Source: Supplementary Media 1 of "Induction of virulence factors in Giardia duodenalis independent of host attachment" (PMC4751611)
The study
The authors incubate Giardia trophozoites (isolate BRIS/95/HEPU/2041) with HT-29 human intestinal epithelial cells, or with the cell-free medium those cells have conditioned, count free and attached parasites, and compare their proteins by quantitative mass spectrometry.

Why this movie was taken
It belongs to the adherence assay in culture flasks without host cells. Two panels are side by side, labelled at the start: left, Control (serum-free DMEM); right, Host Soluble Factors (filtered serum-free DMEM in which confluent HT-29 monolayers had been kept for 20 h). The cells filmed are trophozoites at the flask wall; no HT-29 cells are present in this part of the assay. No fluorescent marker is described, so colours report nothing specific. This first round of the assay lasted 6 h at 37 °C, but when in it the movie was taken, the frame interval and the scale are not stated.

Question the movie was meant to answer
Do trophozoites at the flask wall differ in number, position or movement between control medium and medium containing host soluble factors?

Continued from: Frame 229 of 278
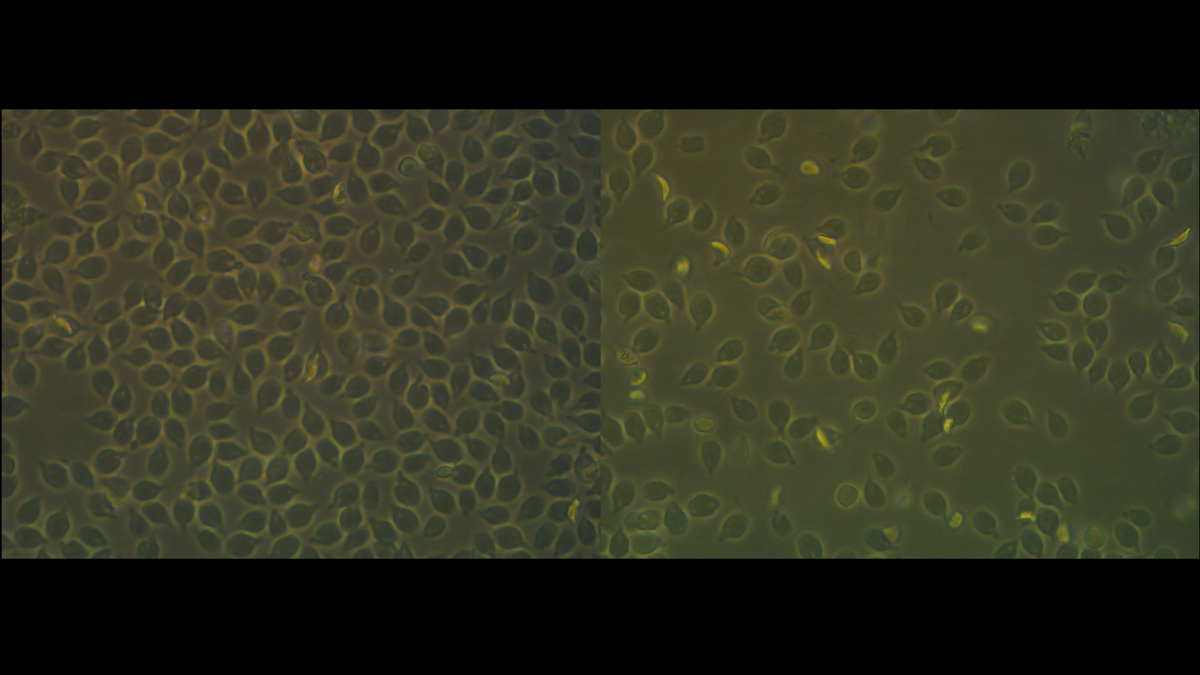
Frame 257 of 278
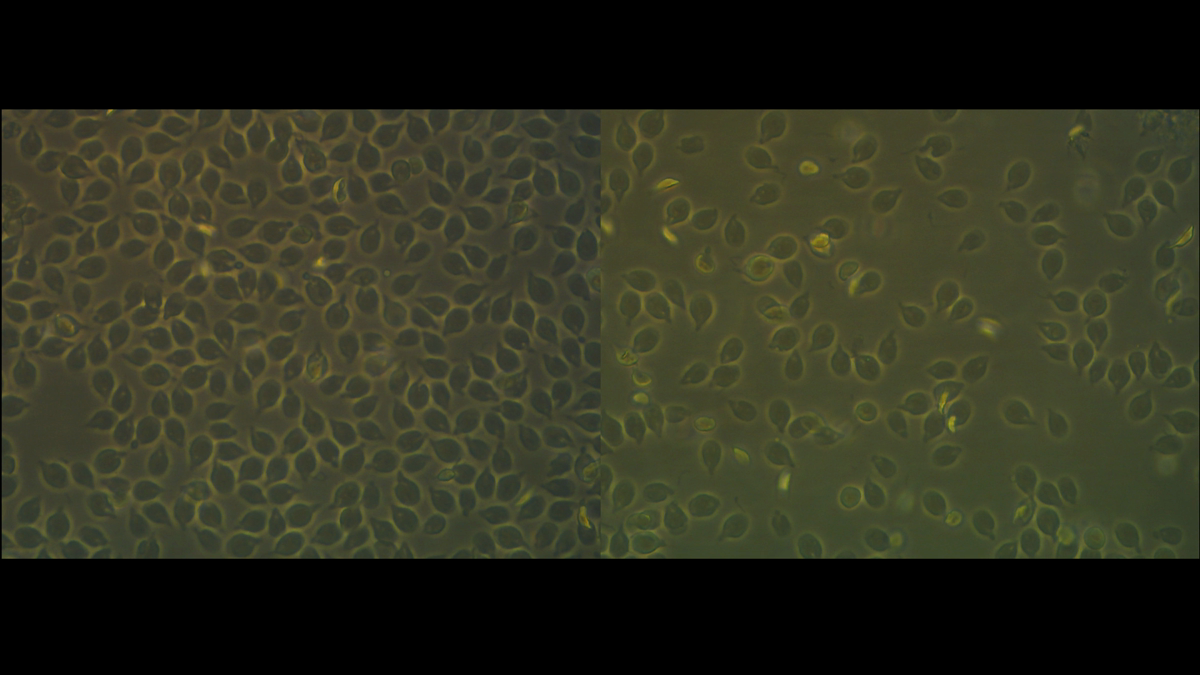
A flat trophozoite in host-conditioned medium changes neighbours along the wall. In the right-hand group, the teardrop that had nested among a trio leaves it, moves about one body length and turns, then in the next step closes on another group, dark and flat in every image. Its former neighbours stay. It is probably skimming with its disc close to the wall, so a settled place need not be permanent. By contrast, the cell that took its place beside the group right of centre has held.

Loose cells roll against attached cells and pass from one to the next without dislodging them. In the upper group, a pale cell overlapping one flat teardrop comes to lie over its neighbour, and both teardrops stay. Beside a pair lower down, a bright edge-on cell first arches, then opens into a pale, broad outline over two successive steps, probably one continuing roll. Near it, a once-flat cell that had drawn away from its group is now round and refractile, so it has probably loosened. The possible settling in the upper central group did not last.

In control medium, an edge-on cell becomes rounded in place and others tilt or fade above an unmoved layer.

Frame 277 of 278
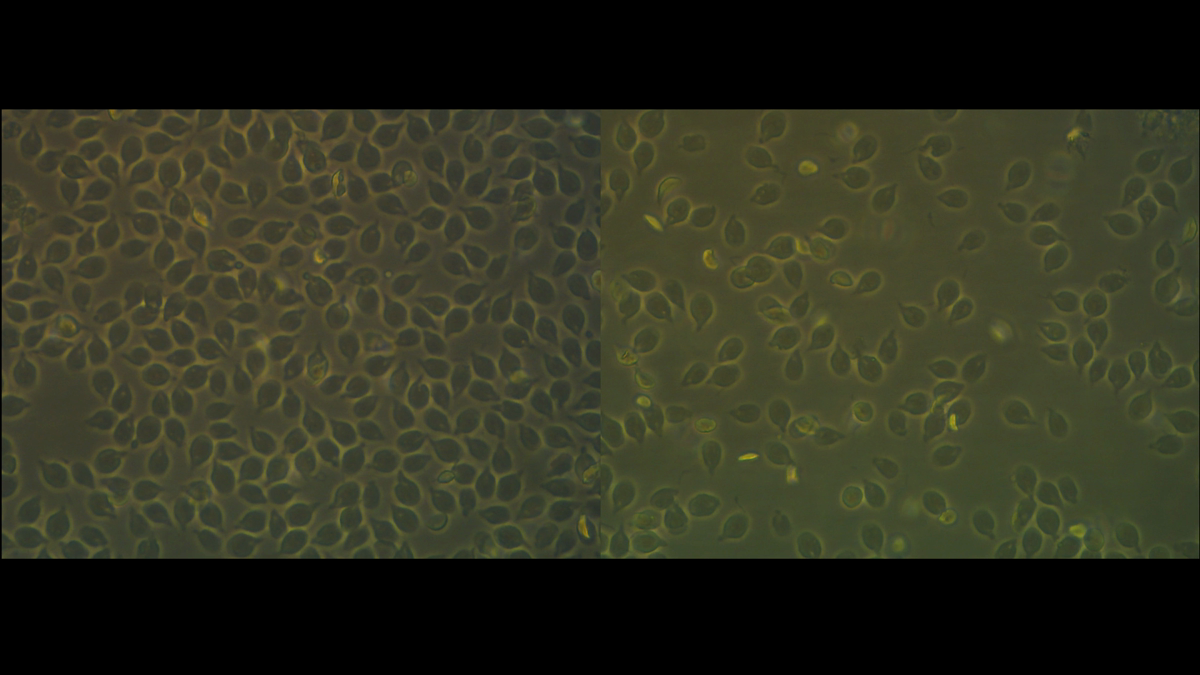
Attachment fails for a cell in control medium too. In the lower part of the packed layer, beside a small bare patch, a formerly teardrop-shaped cell is now small and rounded, then becomes a tilted crescent, as if peeling off the wall; its neighbours do not move. Elsewhere in that layer, blurred cells fade and tilted ones reorient.

In host-conditioned medium, loose cells keep turning. Below one flat teardrop, a tilted cell narrows to a thin edge and swings its long axis the same way over two steps, probably flagella-driven without a disc seal. In the upper group, a rounded, refractile cell becomes a darker, flatter outline overlapping an attached neighbour and keeps it through the second step; overlap makes settling uncertain. The flat cell that changed groups lies against its new neighbour.

Across the movie, flat cells in control medium almost all keep their places, while in conditioned medium about one in five is displaced, turned or lifted. Gains and losses there roughly balance, so the lower attached number mostly arose before filming, from poorer attachment, earlier detachment or uneven settling. Real time is unknown.

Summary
Giardia trophozoites hold a surface with a ventral disc and, from other work, swim and position themselves with flagella (PMC3150270). Here the flask wall replaces the gut lining. At frame 1, flat teardrop cells nearly pave the wall in control medium; in host-conditioned medium less than half as many sit singly or in chains and clusters. Both media also contain refractile or blurred loose cells, which rolled between edge-on and face-on or passed by without clearly dislodging attached neighbours. The control layer hardly changed: almost every flat cell kept its place, and only one clearly peeled up (frames 258–268). In conditioned medium most flat cells held, but some pivoted, glided along the wall (frames 33–98 and 112–154), settled (frames 22–33 and 208–217) or let go (frames 33, 98 and 185). Gains and losses roughly balanced. Real time is unknown; each panel is a series of 26 still images.

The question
Largely. Number differs clearly: far fewer flat trophozoites hold the wall in host-conditioned medium from frame 1 to frame 277. Position differs too: a nearly continuous layer in control against scattered groups and open wall. Movement of flat cells also differs: at the end about 98% of those measured in control still matched their first position and heading, against about 80% in conditioned medium, over the same number of images. Some of this may be passing loose cells hiding attached ones, and the panels are assumed to share one capture interval. Crowding may restrict control cells, although those lining its gap did not move into it either. Loose cells turn and travel in both media; their speeds cannot be given. With one field per medium, the movie cannot show why fewer cells attach, or exclude uneven settling or cell loss.

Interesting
1. Letting go can follow a long period of rocking. The lowest cell of the upper trio swung its tail through about 60 degrees while holding its place (frames 14–177), then lifted and stayed loose (frames 185–277). The sequence is sure; a failing disc seal is a guess. TIRF imaging of the disc rim during rocking, at equal cell density in both media, would test it.

2. Flat cells can change places without lifting. One opened from a crescent, glided over two body lengths and joined a group (frames 14–98), then probably rode over its neighbour and came off (frames 142–185); another moved between two groups (frames 112–154 and 241–271). This looks like skimming. The paths are fairly sure, the mechanism is not. Faster imaging with a membrane dye would show disc contact.

3. Gliding cells stopped against others despite open wall (frames 98, 154 and 263), which may help make the chains and clusters. Confidence is low, since chance or daughters staying together after division could also group cells. Tracking from seeding, with spatial statistics on many fields, would distinguish these.

